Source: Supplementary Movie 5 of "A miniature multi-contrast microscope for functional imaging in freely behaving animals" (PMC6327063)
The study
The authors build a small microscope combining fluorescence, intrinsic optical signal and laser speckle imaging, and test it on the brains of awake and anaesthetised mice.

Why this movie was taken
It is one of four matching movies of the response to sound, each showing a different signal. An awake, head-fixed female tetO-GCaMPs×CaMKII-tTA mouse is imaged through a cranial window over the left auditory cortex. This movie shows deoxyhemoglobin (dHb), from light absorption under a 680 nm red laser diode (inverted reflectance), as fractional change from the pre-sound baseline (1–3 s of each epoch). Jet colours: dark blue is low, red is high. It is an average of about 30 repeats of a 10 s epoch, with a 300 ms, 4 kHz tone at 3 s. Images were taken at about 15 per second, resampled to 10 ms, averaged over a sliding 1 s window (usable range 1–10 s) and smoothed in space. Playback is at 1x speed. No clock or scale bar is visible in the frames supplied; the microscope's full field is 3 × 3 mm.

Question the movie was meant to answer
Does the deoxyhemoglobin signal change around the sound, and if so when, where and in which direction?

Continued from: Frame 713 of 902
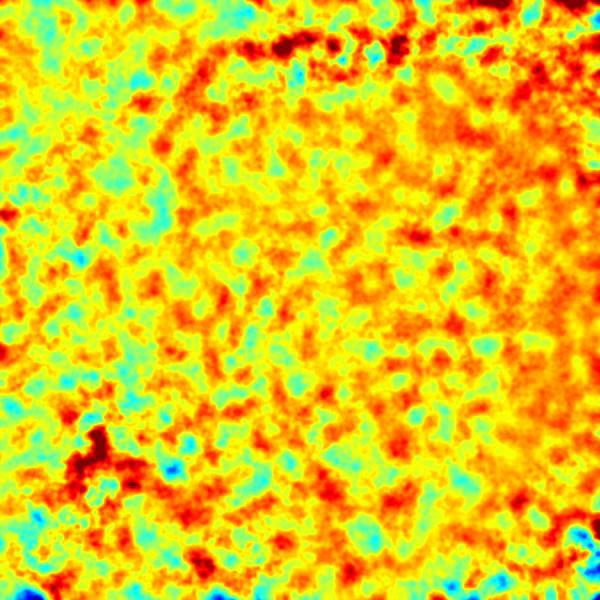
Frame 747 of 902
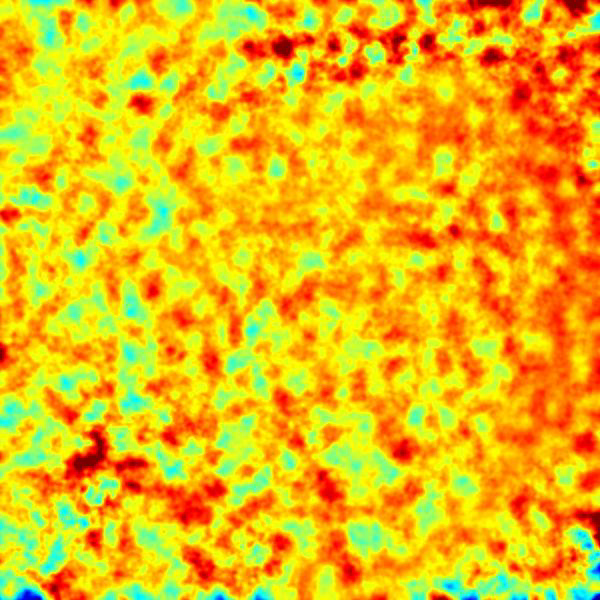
The oxygen deficit relative to rest deepens across the auditory cortex between about 5.1 and 5.5 s after tone onset. Deoxyhemoglobin climbs by a similar small amount in the tissue on both sides, and about twice as much along the margin where the curved strip lay, so the raised territory intensifies toward that edge. The same margin exaggerated the washout and the pre-tone swing, so the steep gradient probably reflects that edge rather than a second vascular territory, although light drifting within each epoch also fits. In the companion maps, flow is near its lowest and blood volume has a small second crest around this time. Slow flow through fuller vessels would raise deoxyhemoglobin, but the flow map swings almost as low before the tone, so the link is only suggestive.

The long curved line breaks up where it bent inward, leaving its chain of spots near the edge, as a passing motion or margin effect would. The strand's upper arm thins as its low neighbour becomes shallower. That shared easing of opposite signs favours a small shift in vessel position, though its side branch persists. No compact 4 kHz focus appears.

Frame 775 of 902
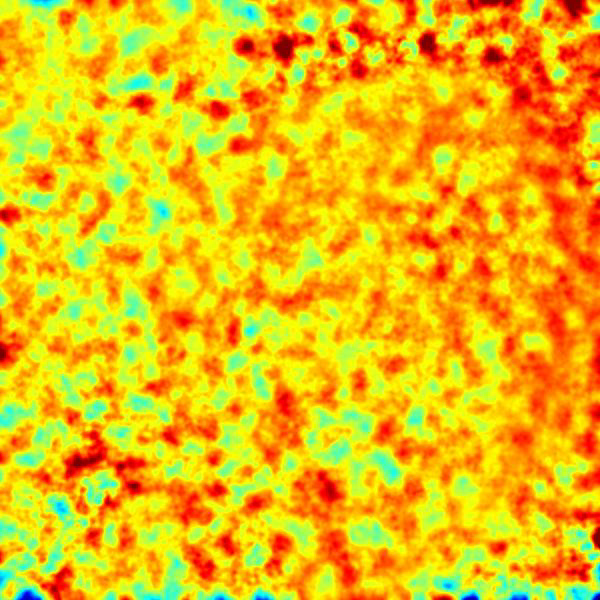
The auditory cortex holds its oxygen deficit relative to rest between about 5.5 and 5.7 s after tone onset, and the broad rise in deoxyhemoglobin has almost stopped. The raised territory away from the strand stays strong but barely spreads, so flow, oxygen use and venous volume have probably settled into a temporary balance. A drift in light that had slowed would look the same, and the shared averaging window could hide a slow turn.

The clearest change is in the strand, which weakens steadily: its core shrinks, its upper arm thins, and a raised cluster along its side branch fades. The low spot beside it barely changes, while another nearby deepens slightly. A simple relaxing of vessel position should ease both signs together, so this modestly favours a small vein losing some deoxyhemoglobin, though noise at this contrasty site remains possible. Across the wider cortex, recovery is not yet visible, and no compact 4 kHz focus appears.

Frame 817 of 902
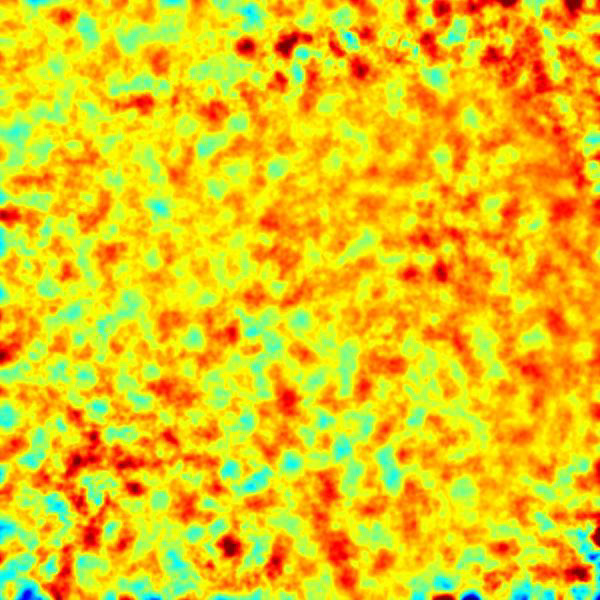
The auditory cortex probably begins to leave its oxygen deficit between about 5.7 and 6.2 s after tone onset. Deoxyhemoglobin eases gradually in the broad territory away from the strand, which loses strength toward the window edge, while more patches on the strand's side slip to baseline or just below. Recovering flow or venous volume settling back could do this as neurons finish restoring ion gradients. The fall is small, and light drifting back would look similar. Most of the raised territory still sits above baseline, so recovery is partial.

The strand redistributes rather than simply fading: its core shrinks, but its side branch links into a longer thin line and its lower end strengthens. This weakens my earlier suggestion of a small vein losing deoxyhemoglobin. Several low spots also deepen steadily just beyond the branch's tip, and such growing opposite signs fit slight vessel displacement or noise better than draining blood. No compact 4 kHz focus appears.

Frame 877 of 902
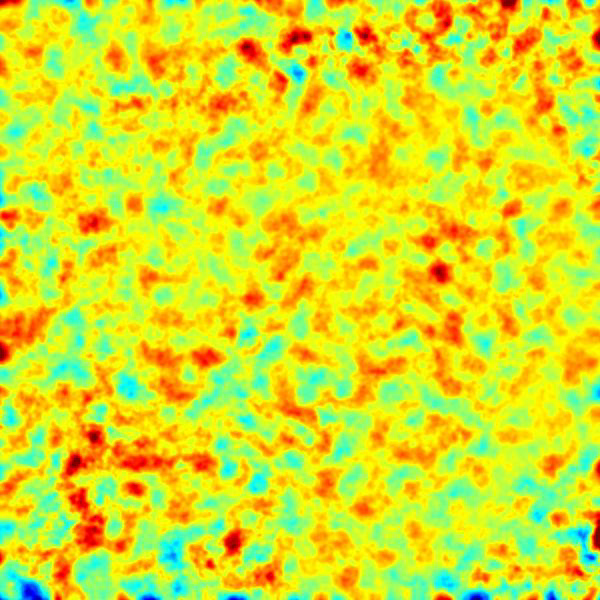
The auditory cortex leaves most of its oxygen deficit between about 6.2 and 6.8 s after tone onset, confirming the recovery suspected earlier. Deoxyhemoglobin falls steadily in the broad territory away from the strand, which breaks into patches, so the side-to-side gradient nearly flattens and most tissue sits only slightly above baseline. Recovering flow, shrinking venous volume or falling oxygen use could each do this; a reversing light gradient could too.

The swing from a low near 2.2 s to a high near 5.6 s, then down again, resembles one slow vascular oscillation. Vessels can oscillate spontaneously near 0.1 Hz (PMC11023696), and responses in awake rat cortex oscillate without matching neuronal changes (PMC3556776). So the tone may have reset vasomotion rather than caused a separate deficit, but one cycle cannot settle it.

The strand does not join this recovery: its core holds and its side branch thickens slightly while its lower end fades. It therefore behaves independently of the wider tissue, as local vessel displacement or noise would. A raised patch also grows at the nearby window edge. No compact 4 kHz focus appears.

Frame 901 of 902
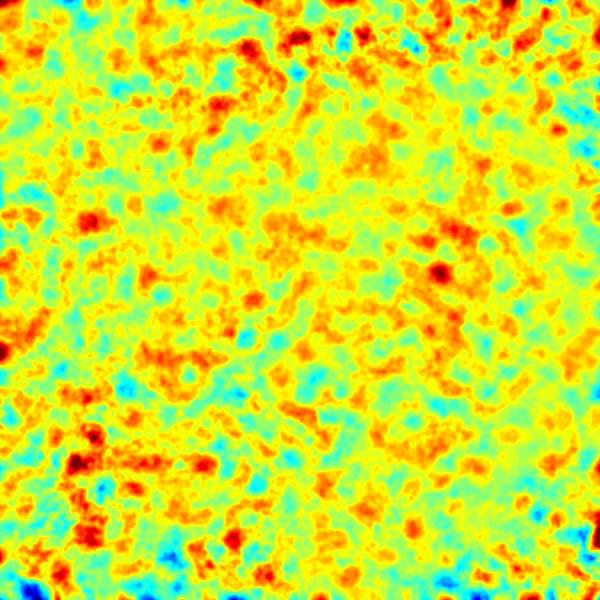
The auditory cortex ends the epoch close to its resting oxygen balance, about 7.0 s after tone onset if the first frame marks 1 s. Deoxyhemoglobin eases a little further in this last quarter second: most tissue stays slightly above baseline, with the clearest easing near one corner of the side that carried the broad raised territory. The average is now back within the range of the pre-tone swing, so whatever excess remains cannot be told from spontaneous drift.

The strand's side branch thins slightly while its core stays high, and a low spot between them steadily deepens. These growing opposite signs fit a small vessel shift or noise better than blood filling or draining.

Over the whole epoch, the small rise near the tone was no larger than the pre-tone swing. Deoxyhemoglobin then fell strongly to a low near 2.2 s, regained baseline near 4.4 s, overshot to a smaller high near 5.6 s, then eased. The fall and overshoot fit functional hyperemia and a vascular rebound, but drifting light is not excluded, and no compact focus located 4 kHz-tuned cortex.

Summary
Excitatory neurons, inhibitory neurons and astrocytes in auditory cortex draw oxygen from hemoglobin, and local activity normally makes arterioles dilate so that fresh blood outpaces use. Deoxyhemoglobin reports the balance between oxygen use, flow and blood volume. If the first frame marks 1 s, the cortex made only a small spontaneous swing in the 2 s before the tone. A slight rise around the tone was no larger than that swing and began before it. From about 0.7 s after tone onset deoxyhemoglobin fell below baseline across the window, reaching its low near 2–2.4 s, about five times the pre-tone swing. Companion maps show flow and total blood rising first, so this is probably functional hyperemia washing deoxyhemoglobin out. Recovery was half complete at about 3.2 s and reached baseline near 4.4 s. A smaller overshoot, about a third of the fall, peaked near 5.6 s. Reduced flow, lingering oxygen use or slow venous refilling could explain it. By 7 s the average was back within the pre-tone range. Averaging delays these times by up to about half a second.

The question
Largely answered for when and which direction, weakly for where. Deoxyhemoglobin falls after the sound: frame 1 is near balance, frame 379 shows a broad fall, frame 429 its low, frame 521 half recovery, frame 713 the overshoot and frame 901 a near return. The fall far exceeds the pre-tone swing, and averaging about 30 repeats makes a tone-locked response likely; the overshoot, about twice that swing, is less secure. An early rise is not established. The response is widespread. Its strongest part is a curved strip that follows the edge of the responding cortex and is probably a window-margin effect. No compact 4 kHz focus appears, although the companion calcium map has one. No silent control was shown, so drifting light, motion or arousal cannot be excluded.

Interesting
The cortex swings from low to high and back over several seconds. The tone may have triggered an oxygen rebound, or reset spontaneous vessel oscillation; oscillating responses are known in awake rats (PMC3556776). I am confident of the fall, moderately sure of the overshoot, and unsure of its cause. Longer epochs, silent trials and single-trial phase analysis, with flow measured alongside, would help.

The curved strip shows the deepest fall and the strongest overshoot, but it also doubles the swing before the tone and keeps step with the interior without lag. It therefore probably amplifies whatever the tissue does, through the window margin, rather than acting as a draining vein. A thinner band entering cortex from its corner does follow a vessel-like line in the companion calcium map. A vessel map, a second wavelength and motion tracking would test both.

Calcium rises in compact foci and blood volume rises in a branching vessel tree, yet deoxyhemoglobin falls over most of the window. Oxygenated blood may spread beyond the neurons responding to 4 kHz, the weak 680 nm signal may be too noisy to show a focus, or arousal may drive a brain-wide change. I am fairly sure the fall is broad, unsure why. Comparing several tone frequencies with pupil size and a non-auditory cortical region would separate these.

